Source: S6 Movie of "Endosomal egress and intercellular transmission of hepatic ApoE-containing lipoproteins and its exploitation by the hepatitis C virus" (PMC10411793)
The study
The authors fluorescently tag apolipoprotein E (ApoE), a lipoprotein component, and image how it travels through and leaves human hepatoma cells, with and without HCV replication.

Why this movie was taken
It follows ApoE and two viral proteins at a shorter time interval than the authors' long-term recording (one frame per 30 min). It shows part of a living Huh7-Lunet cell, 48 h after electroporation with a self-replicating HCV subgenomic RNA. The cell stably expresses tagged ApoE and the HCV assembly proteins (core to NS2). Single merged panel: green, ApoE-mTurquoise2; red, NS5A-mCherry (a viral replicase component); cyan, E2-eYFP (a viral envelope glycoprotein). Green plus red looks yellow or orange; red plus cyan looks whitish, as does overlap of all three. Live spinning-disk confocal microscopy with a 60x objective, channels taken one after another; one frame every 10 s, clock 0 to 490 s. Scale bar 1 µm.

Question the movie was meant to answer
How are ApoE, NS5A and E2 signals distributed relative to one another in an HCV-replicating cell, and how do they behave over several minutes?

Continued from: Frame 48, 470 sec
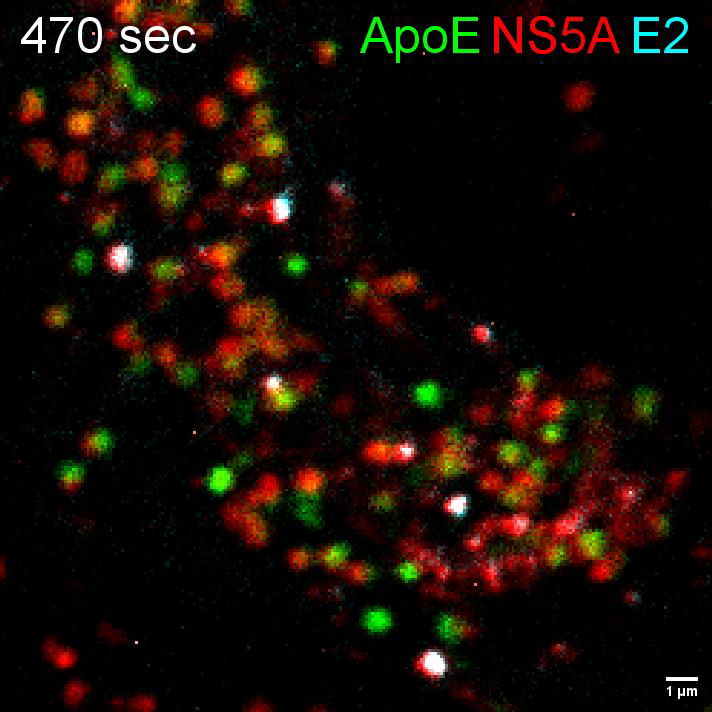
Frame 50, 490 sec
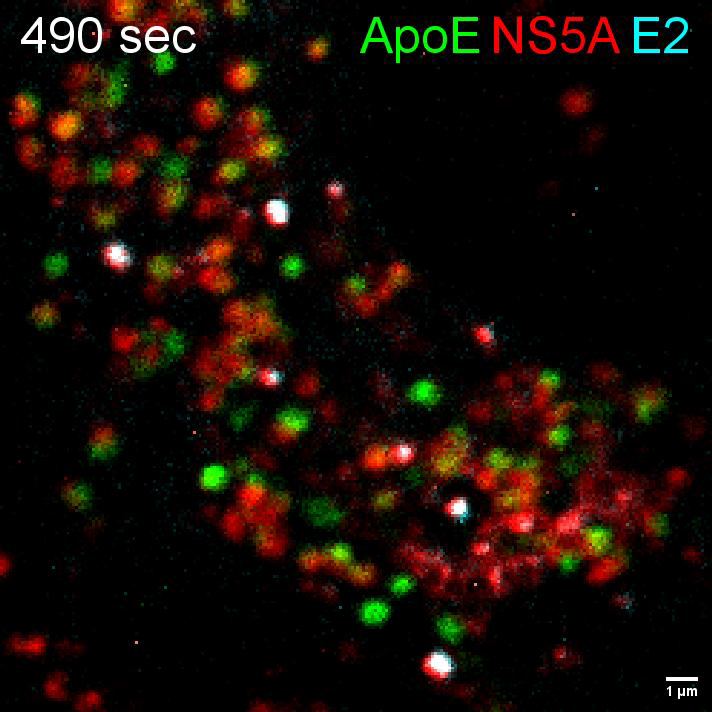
The mid-cell contact between ApoE and E2 is brief. The ApoE/NS5A punctum pulls away from the E2/NS5A focus, widening the gap from about 0.6 to 1.6 µm, and takes no evident E2 with it. Its ApoE and NS5A end up offset, suggesting adjoining compartments, though sequential imaging could contribute.

On the left, an ApoE punctum moves from about 1.1 to 2 µm from its E2/NS5A focus within 10 s. An upper one jumps roughly 1.5 µm by 480 s, then nearly stops, which fits motor transport if it is the same punctum. The ApoE punctum that left the lowest E2/NS5A focus has not returned and is now about 2.6 µm away, so that contact was long-lived but reversible; a dimmer ApoE punctum lingers about 1.1 µm from the focus without touching it. The brightest E2 foci shift under 0.3 µm, including the one parked in the dark gap.

Over 490 s, NS5A overlaps separately with mobile ApoE and with mostly stationary E2, while ApoE–E2 contacts are fewer, reversible and, taken together, about as common as chance would give. The movie shows no clear assembly or release, and cannot say whether these encounters transfer cargo.

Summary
In this HCV-replicating hepatoma cell, NS5A occupies many small bodies plus mesh-like, probably ER-derived regions. ApoE occupies mobile puncta, many overlapping or touching NS5A. E2 is concentrated in a few intense foci, all of the bright ones NS5A-positive. ApoE puncta alternate pauses, drift, fast steps and reversals, some with NS5A. An intense, NS5A-poor ApoE punctum goes out about 2 µm by 30 s and is most of the way back by 60 s; at the far left, an ApoE/NS5A punctum runs inward about 2 µm by 330 s and back by 340 s. Both fit bidirectional motor transport. Because cytoplasm on the left of the lower cluster also drifts together by about 0.4 µm around 270–300 s, slow movement is weaker evidence for motors.

Most bright E2 foci shift only gradually, although one E2/NS5A focus relocates about 2 µm by 440 s. The lowest focus keeps an ApoE neighbour until 310 s, loses contact by 320 s, regains it by 360 s and loses it again by 440 s. NS5A bodies repeatedly bunch and separate, without proof of fusion or fission.

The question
The movie answers this partly. NS5A overlaps two populations: mobile ApoE puncta, and brighter, slower E2 foci. About 58% of the clearer ApoE puncta have an NS5A peak within 0.35 µm, against 14% after displacing them by 1.5 µm; for bright E2 foci the figures are 100% and 13%. Joint travel, best followed at 30–110 and 320–350 s for ApoE/NS5A and up to 440 s for E2/NS5A, supports shared or tethered structures beyond chance overlap. The slower E2/NS5A foci agree with reports that E2-positive NS5A puncta are less mobile than E2-negative ones (PMC7919264). ApoE lies within 1 µm of a bright E2 focus no more often than chance (9% against 12% of puncta), so the lowest focus at 0–310 and 360–430 s is an exception that lasts yet reverses.

It does not establish molecular binding, cargo exchange, virion assembly or secretion. Dimmer whitish foci show no measurable ApoE, but the brightest are saturated in the merge, so ApoE there cannot be excluded, and one plane of one cell gives no general frequencies.

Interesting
1. The ApoE contact at the lowest E2/NS5A focus lasts minutes, survives brief ApoE bridges at 230 and 260 s, and re-forms. This could be a membrane contact where ApoE meets envelope protein, or crowding. Its duration is clear; tethering is uncertain, since ApoE–E2 proximity overall is at chance level. Faster volumetric imaging followed by correlative electron microscopy could test it.

2. ApoE/NS5A puncta start, stop and reverse together. NS5A, on the cytosolic membrane face, may ride ApoE-containing vesicles, perhaps toward secretion or degradation. I am fairly confident of co-movement, but not of vesicle identity. In the authors' uninfected cells many ApoE puncta carry the late-endosomal protein CD63, and colchicine nearly halts them. HCV core, too, travels with ApoE, and its runs depend on microtubules and average 0.13 µm/s (PMC3252379). Colchicine and CD63 labelling in cells like this one would be direct tests.

3. The relocated E2/NS5A focus ends, from 440 s, within a dark gap about 2 µm across that had been empty of all three signals and is bordered by NS5A. The gap might contain a lipid droplet, relevant to assembly, or another unlabelled organelle. The position is clear, the meaning speculative; lipid dye and labelled core could test it.

